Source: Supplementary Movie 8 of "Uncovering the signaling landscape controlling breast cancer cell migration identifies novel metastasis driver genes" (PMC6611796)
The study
The authors use siRNA knockdown, gene by gene, in two highly motile human triple-negative breast cancer cell lines (Hs578T and MDA-MB-231), and use imaging to test which signalling genes affect how the cells migrate.

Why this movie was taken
It belongs to the live-cell random migration assay, which has matching mock-control movies. Here MDA-MB-231 cells were transfected with siRNA against ITGB1 (integrin beta-1) and, after 65 h, seeded on fibronectin-coated glass-bottom wells. According to the methods, the cells stably express GFP, so the grey signal should be GFP marking whole cells; there is no separate nuclear or structural marker. Single panel, widefield, 20x objective, 2x2 stitched field. One frame every 12 min, played at 10 frames/s; the 59 frames span about 11.6 h. No clock or scale bar is visible in the first and last frames.

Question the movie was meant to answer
How do individual MDA-MB-231 cells move and what shapes do they take over time after ITGB1 knockdown?

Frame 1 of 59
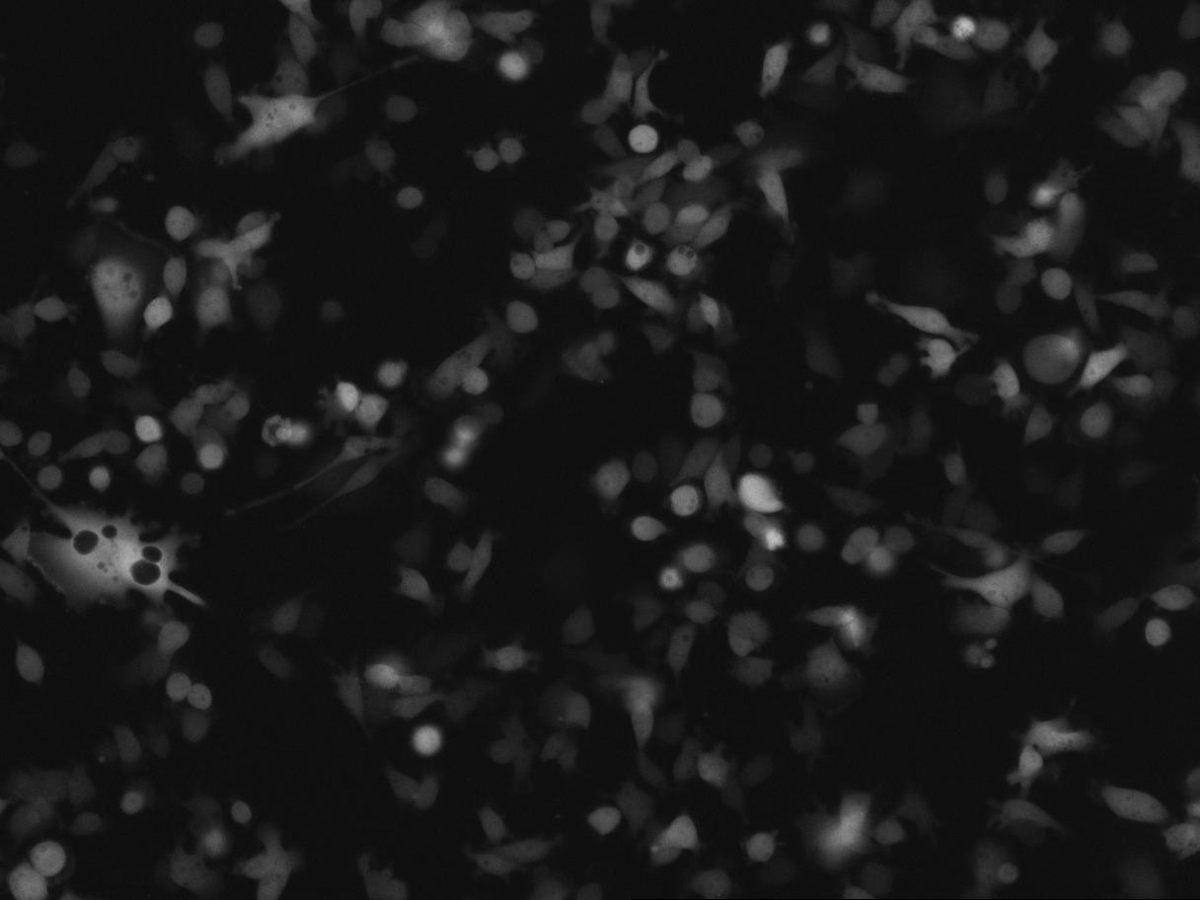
These are MDA-MB-231 cells, mesenchymal-like breast cancer cells that normally crawl singly: actin polymerisation pushes the front forward, integrins grip the matrix and link it to actin, and myosin contraction pulls up the rear. On fibronectin, the main grip usually comes from α5β1, so silencing ITGB1 tests how cells spread, polarise and move when β1 adhesions are depleted. αv integrins such as αvβ3 also bind fibronectin and may partly compensate. GFP fills the cytoplasm and reports cell shape, not integrin level or adhesions, so knockdown in any one cell cannot be seen.

At the start, the population is mixed and many cells are poorly spread. Numerous cells are compact, round or oval with few protrusions, which fits weak adhesion, though recent seeding, mitosis or ill health could also round them. Others do hold the substrate: spindle-shaped cells are stretched between opposite ends, and some trail long, thin processes, perhaps tails that have not released. A few very large cells are well spread, one with big GFP-excluding compartments, probably vacuoles, and several spiky extensions. One blebbed, fragmented-looking cell may be dying. Cells lie singly or in loose clusters. Whether the round cells can crawl, and whether ITGB1 loss explains their shape, needs later frames and the mock control.

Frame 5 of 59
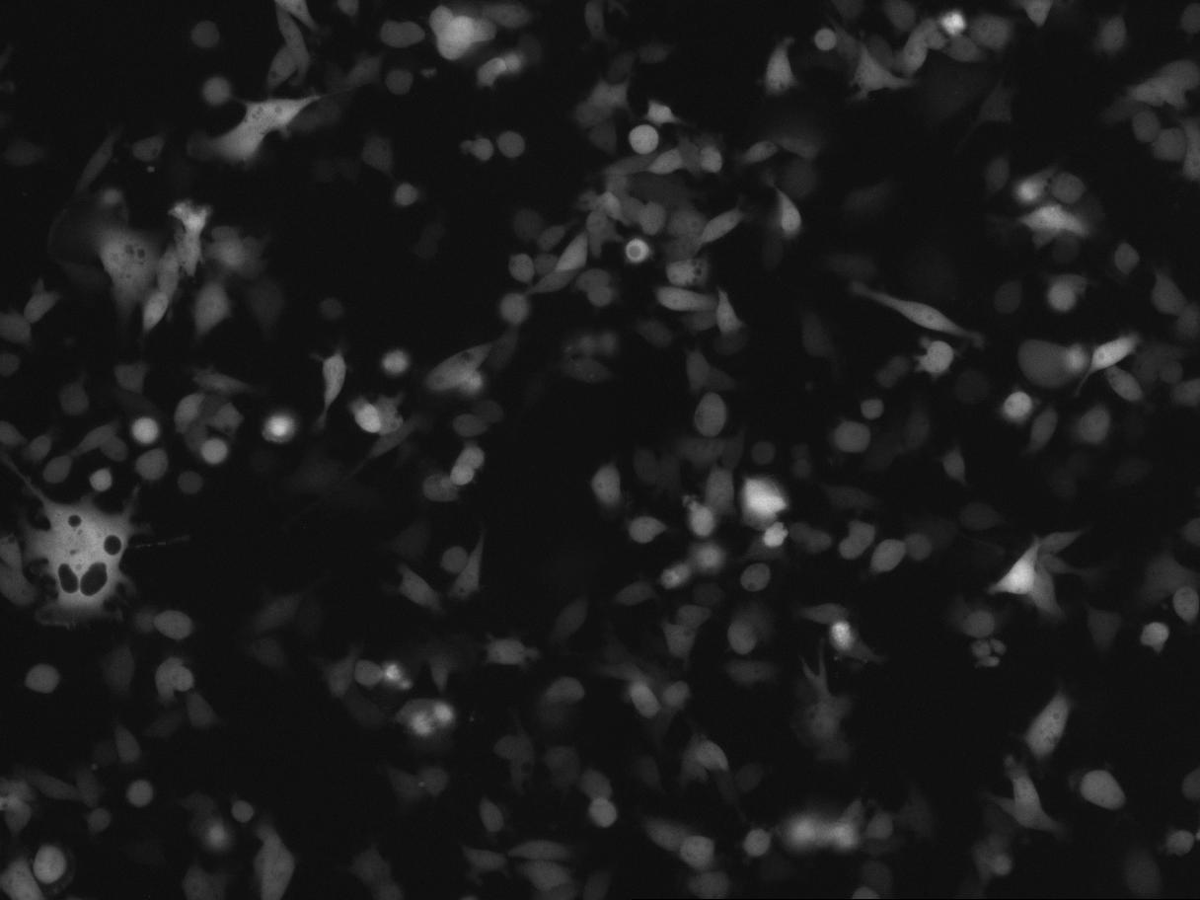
Over these 48 minutes the spread cells remodel their shape and grip, while many round cells, including several bright ones, barely leave their places. Some cells can therefore still build traction, perhaps through αv integrins or residual β1, though incomplete knockdown is equally possible.

The large vacuolated cell reorients. Its thick process on the side facing the open area withdraws to a thin, beaded strand, probably a retraction fibre still anchored at its tip, while a broad lamella with a bright, ruffle-like rim forms at its lower edge. Its vacuoles shift within the body, carried as the cytoplasm reshapes, and two come to lie side by side near the new front. Nearby, the two long-tailed cells draw in or lose their trailing processes, so those tails can release. One compact cell stretches into a spindle with a thin tail within about 30 minutes, so compact shape is not always fixed.

The blebbed cell next to them alternates between irregular and round, so blebbing motility or early death both remain possible.

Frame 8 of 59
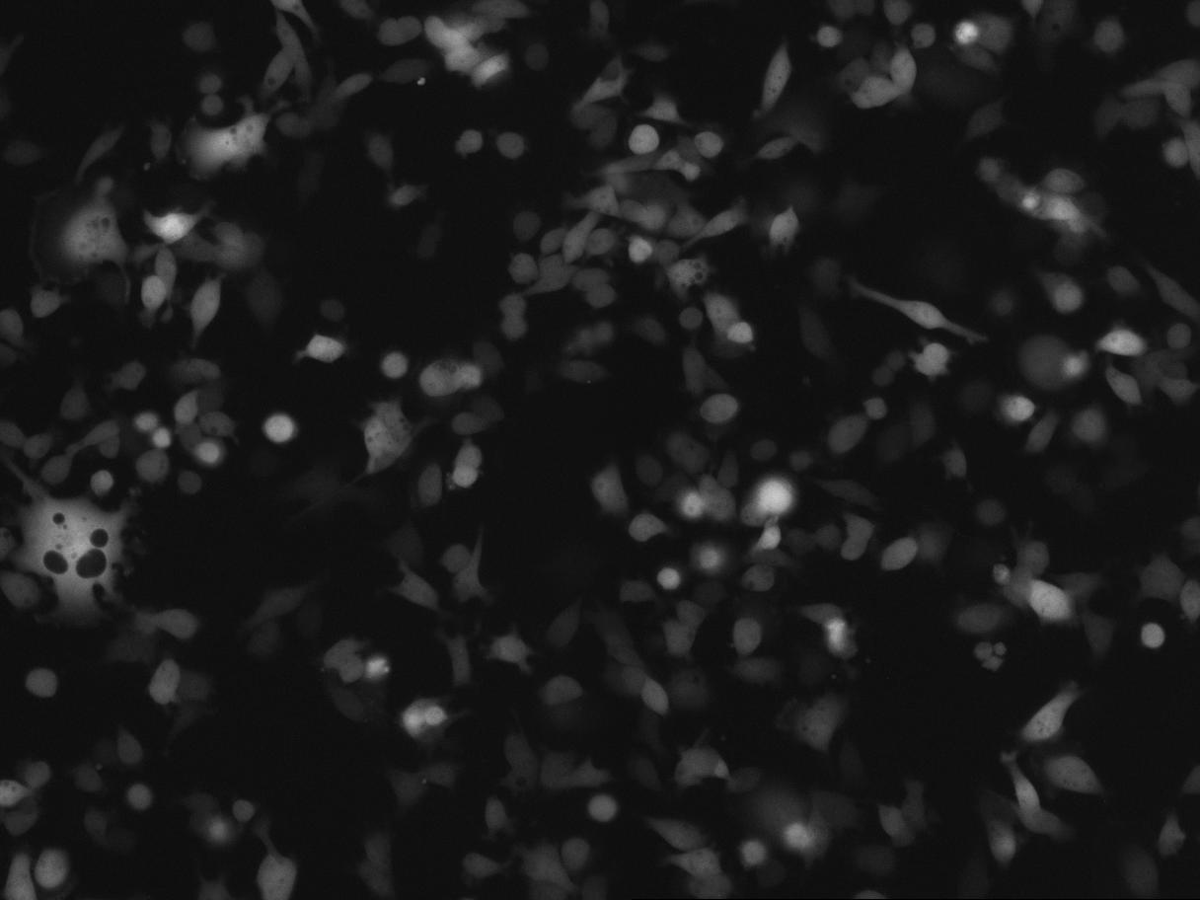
Some cells now run a full crawling cycle, so front protrusion, traction and rear release still work together in part of this population. One tailed cell broadens at its front and draws its body forward, its rear thins to a long thread, and within the next 12 minutes the thread is gone and the cell lies across its former axis. Tension probably built until the rear adhesions failed, after which polarity was reset. The large pale cell similarly shifts its body toward a wide, thin lamella while its opposite tail narrows and draws in. A ruffling cell nearby collapses its front and re-forms as a crescent, so its direction is not stable.

Traction without release gives little travel: one long spindle stays stretched between both ends.

One bright round cell becomes two smaller touching ones, most likely by mitosis, so at least some rounding reflects division rather than weak adhesion. Other round cells still hardly move. The blebbed cell near the former long-tailed pair smooths into an intact bright sphere and stays put, which weakens the early-death reading and also shows no blebbing migration. A separate cell toward the lower right remains a cluster of small lobes, which fits a dying cell better.

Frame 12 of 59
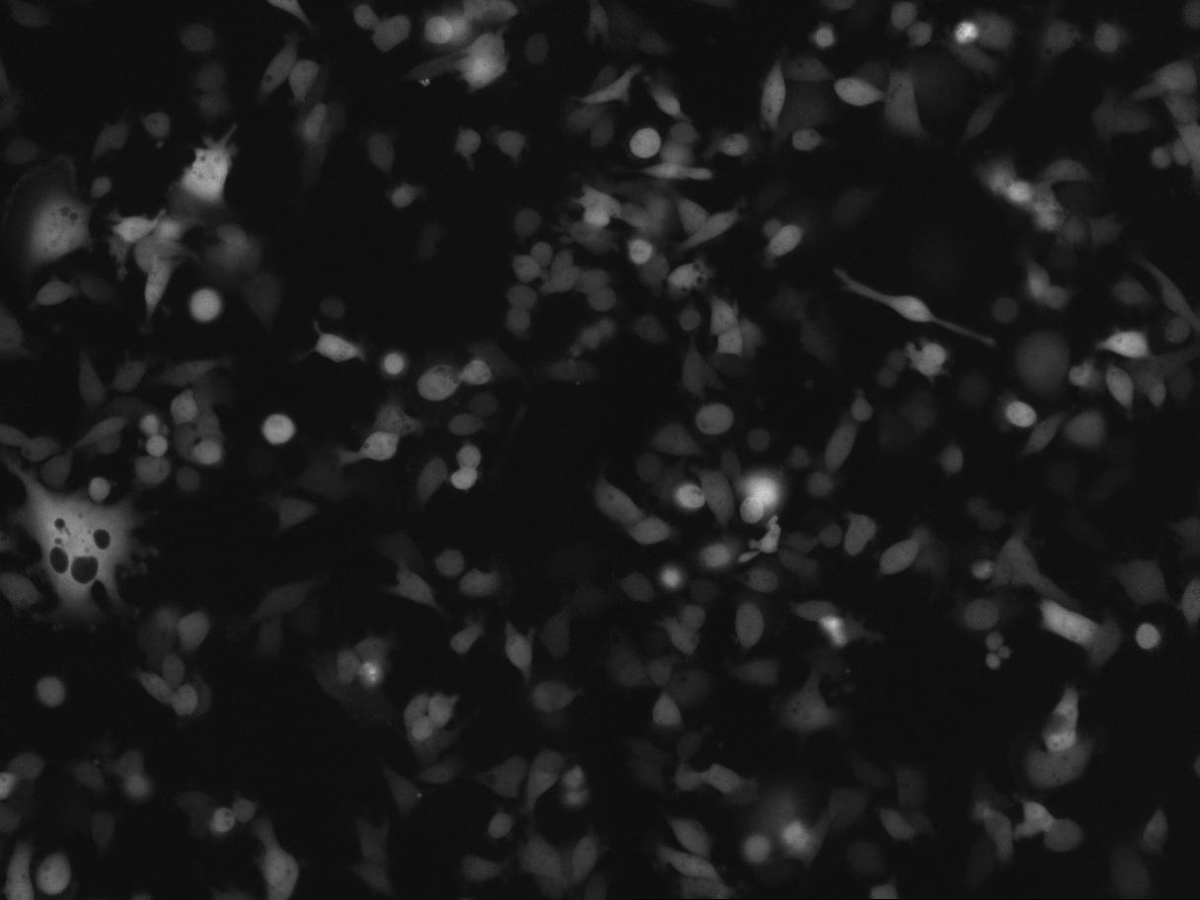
Crawling and rounding now occur side by side. The large pale cell is the most persistent crawler so far: it keeps its broad, thin lamella at the front while its body follows and the trailing tail is pulled in, so protrusion, grip and release stay coordinated over 48 minutes. A second bright ruffling cell, above the one that formed a crescent, first breaks into a spiky outline, then narrows and advances toward the neighbouring cluster with a smooth front and spiky rear, probably retraction fibres left as its edge withdrew. It covers far more ground than most cells in the field, so strong traction is still possible in some of them.

A spindle beneath that cluster loses its tapered ends and becomes a smooth sphere within about 24 minutes, then stays round. This looks like mitotic rounding, though it has not divided, so detachment remains possible. Farther along, a spindle emerges from an apparently single vacuolated cell, most likely overlapping cells separating, then flattens.

The long bipolar spindle stretches slightly further without releasing either end. The isolated bright sphere and lobed cell barely move, so rounded cells still contribute little migration.

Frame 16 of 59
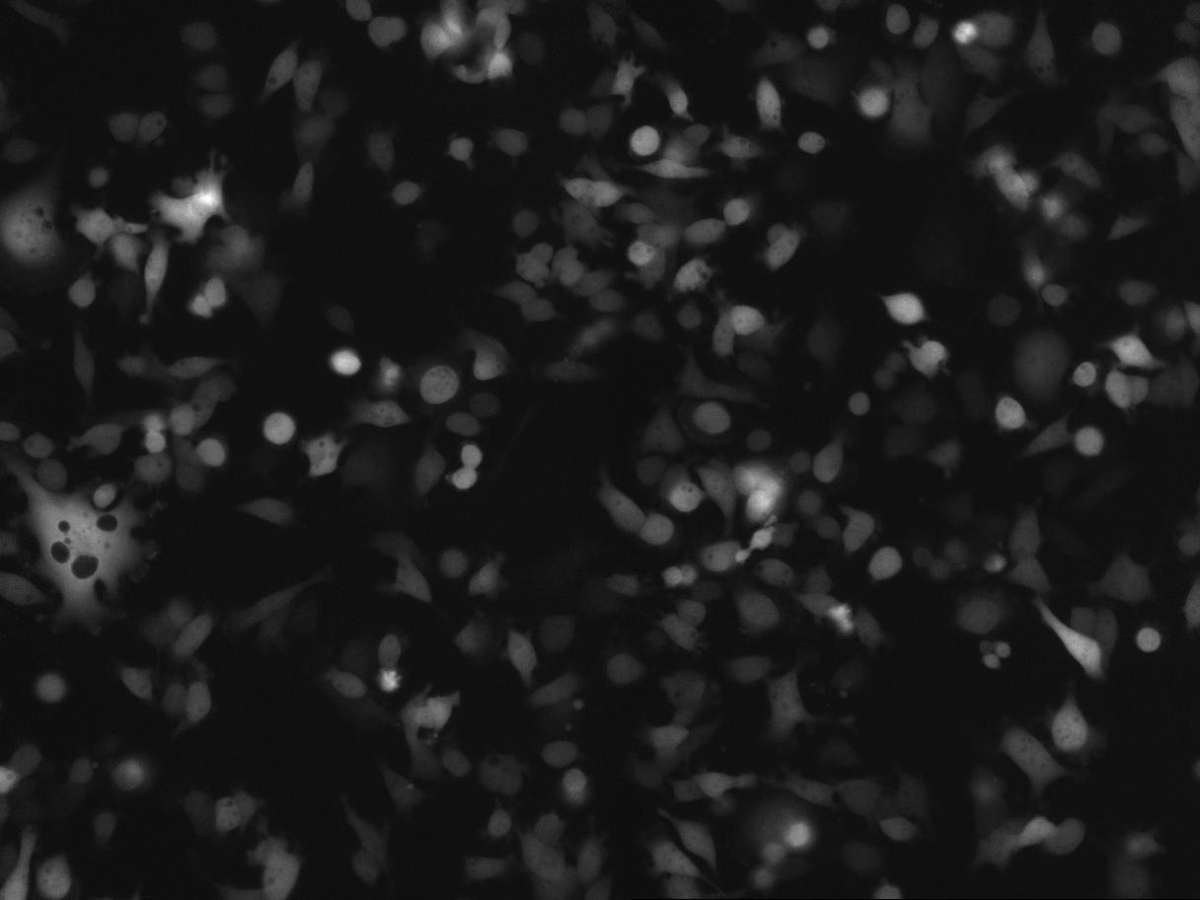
Part of the rounding is now clearly mitotic. The smooth sphere beneath the cluster, formed from a spindle before the last note, elongates slightly and then splits into two touching daughters between 24 and 36 minutes into this interval. Division, not detachment, therefore explains that cell. A smaller round cell nearby also breaks into two irregular parts, which could be division or blebbing death, while an isolated bright sphere stays round and undivided.

The long bipolar spindle finally loses its grip at both ends: it stays extended for about 24 minutes, then both processes shorten rapidly into a compact lemon shape. Its body barely moves, as expected if contraction pulled both ends inward with little front-rear bias. It may be entering mitosis.

Crawling continues elsewhere. One spindle travels toward its thin process while withdrawing branched extensions behind it, then becomes spiky and compact. The large pale cell shifts further outward, whereas the vacuolated giant stays anchored. The ruffling cell stops advancing and broadens sideways, so its polarity remains unstable.

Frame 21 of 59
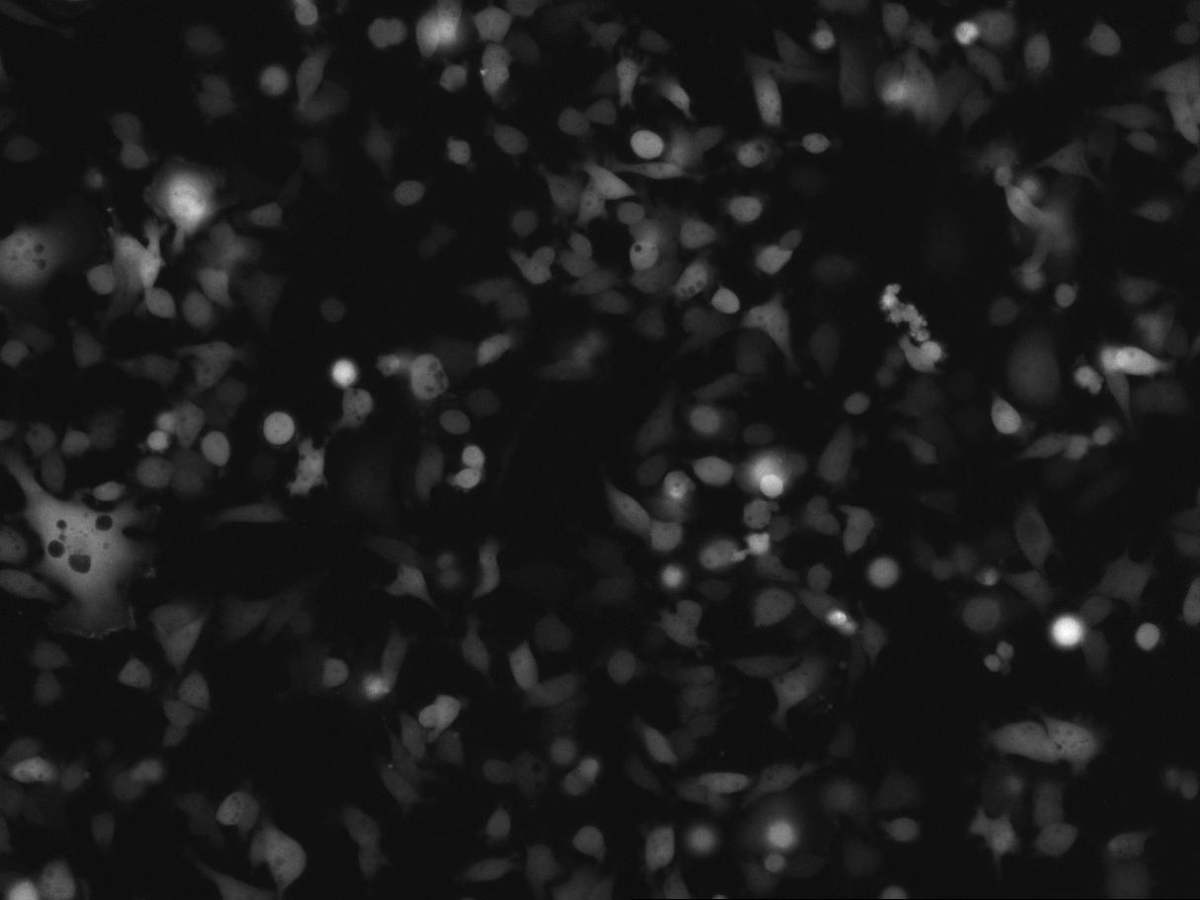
Loss of attachment now has at least two outcomes. The bright lemon-shaped cell, probably the long spindle that released both ends, stays compact for about 36 minutes, then within 12 minutes breaks into a chain of bleb-like fragments. This fits apoptosis better than the mitotic entry I suggested, although violent blebbing of a living cell could look the same this early. Loss of β1 survival signalling could contribute, but a single event cannot show that. In contrast, a bright tailed cell further toward the lower right withdraws its tail within 12 minutes and becomes a smooth sphere that remains intact, probably mitotic rounding, though it has not divided. The tailed cell that earlier completed a crawling cycle is also now a tight bright sphere, so a cell that can crawl may still let go.

The daughters beneath the cluster respread and dim within about 12–24 minutes as they flatten, yet stay neighbours, so these cells can rebuild adhesion after division.

Shape change still brings little travel elsewhere. The ruffling cell retracts its spikes and mounds up in place, while a speckled cell cycles from spiky to smooth to ragged. The vacuolated giant spreads a wider lower lamella but keeps its opposite process anchored.

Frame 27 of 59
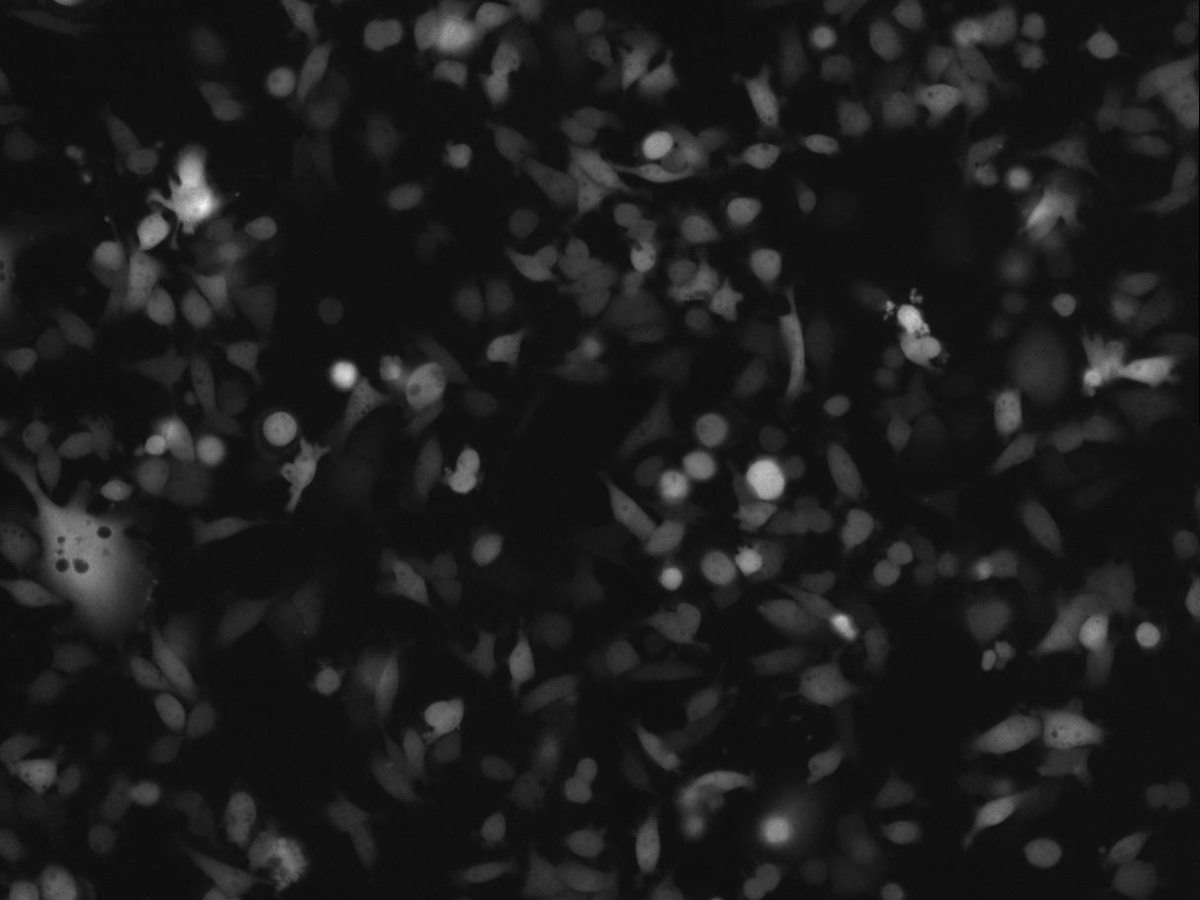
Division is now confirmed for the bright sphere I took for a mitotic cell, probably the one that withdrew its tail. It stays round for about 24 minutes, splits into two daughters within the next 12, and by the end the pair has dimmed, one flattened and the other more compact. In this cell, adhesion is given up for division and rebuilt soon after. A bright cell in the central cluster has meanwhile become a large smooth sphere, perhaps entering mitosis.

The chain of blebs gathers into a compact body with small fragments around it. This still fits apoptosis, but such regathering makes death less certain than I implied. A previously smooth cell near the lower edge turns ragged and blebbed late on, possibly also dying.

Crawling remains uneven. A triangular cell stretches into a long spindle, and the large pale cell largely leaves the field, still persistent. The ruffling cell throws out and withdraws branched protrusions with little net travel, while the vacuolated giant loses side spikes and keeps its long process anchored. Several isolated spheres remain static.

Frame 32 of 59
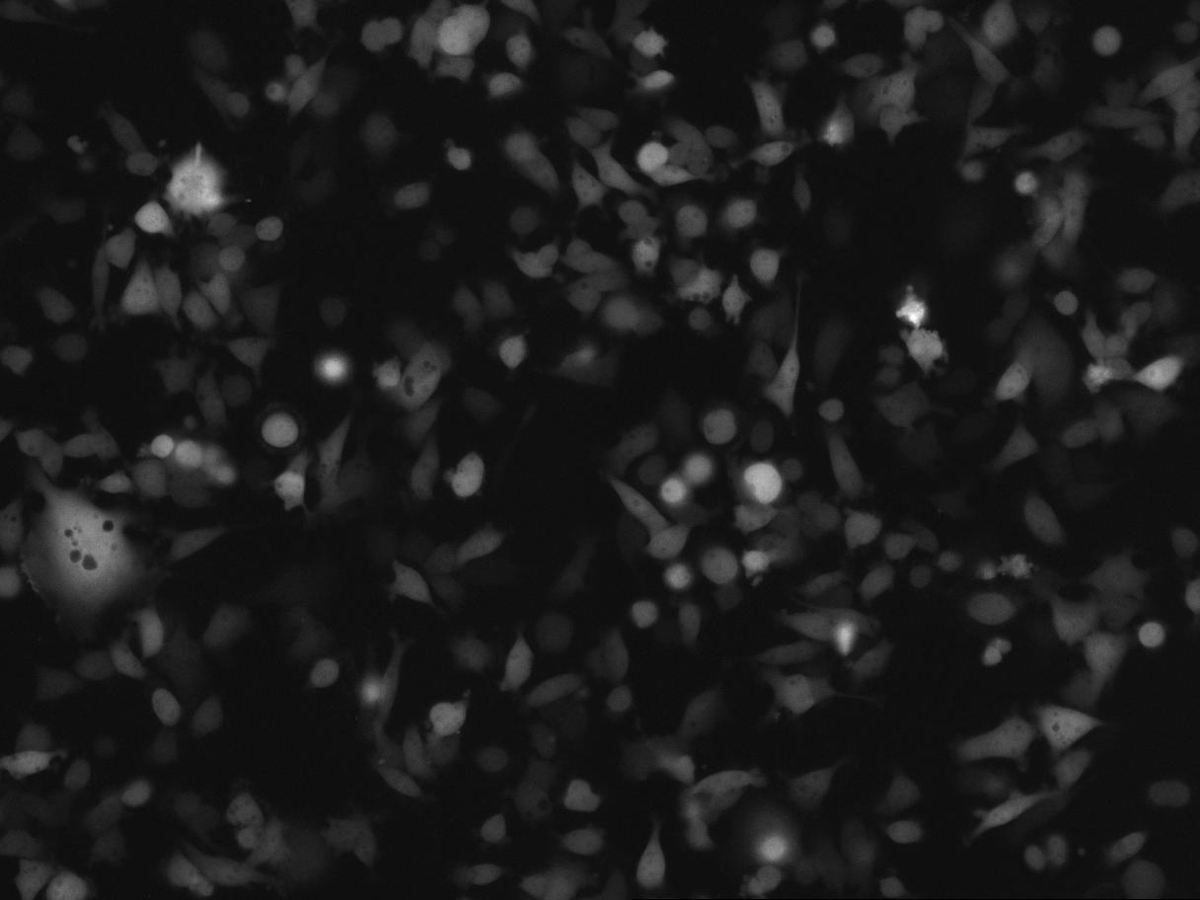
Polarity still forms and collapses faster than most cells can turn it into travel. A spindle near the field's centre becomes strongly front-rear: its body swells at one end while the other thins to a long thread that stays nearly in place, so its contents move forward but the rear has not released. A triangular cell below the isolated bright sphere completes more of the cycle, compacting, then stretching and shifting forward as a spindle.

The ruffling cell keeps branched protrusions for about 48 minutes, then within 12 withdraws nearly all of them into a rounded, ruffled mound. The vacuolated giant keeps its process anchored while thin, ruffled lamellae spread along its flanks, and its vacuoles go on shrinking although its spread area hardly changes.

Above the giant, a sphere probably divides as its neighbour rounds. The isolated sphere to its right is different: a thin rim of cytoplasm surrounds it, most likely a narrow lamella spread equally on all sides, so this cell is attached but has no front. Roundness here can therefore mean unpolarised, poor spreading rather than mitosis. The large central sphere remains undivided for another hour, so mitotic delay or non-mitotic rounding is possible. The former blebbed chain is now one compact, bright, ragged body that has not dispersed, so death is still unproven.

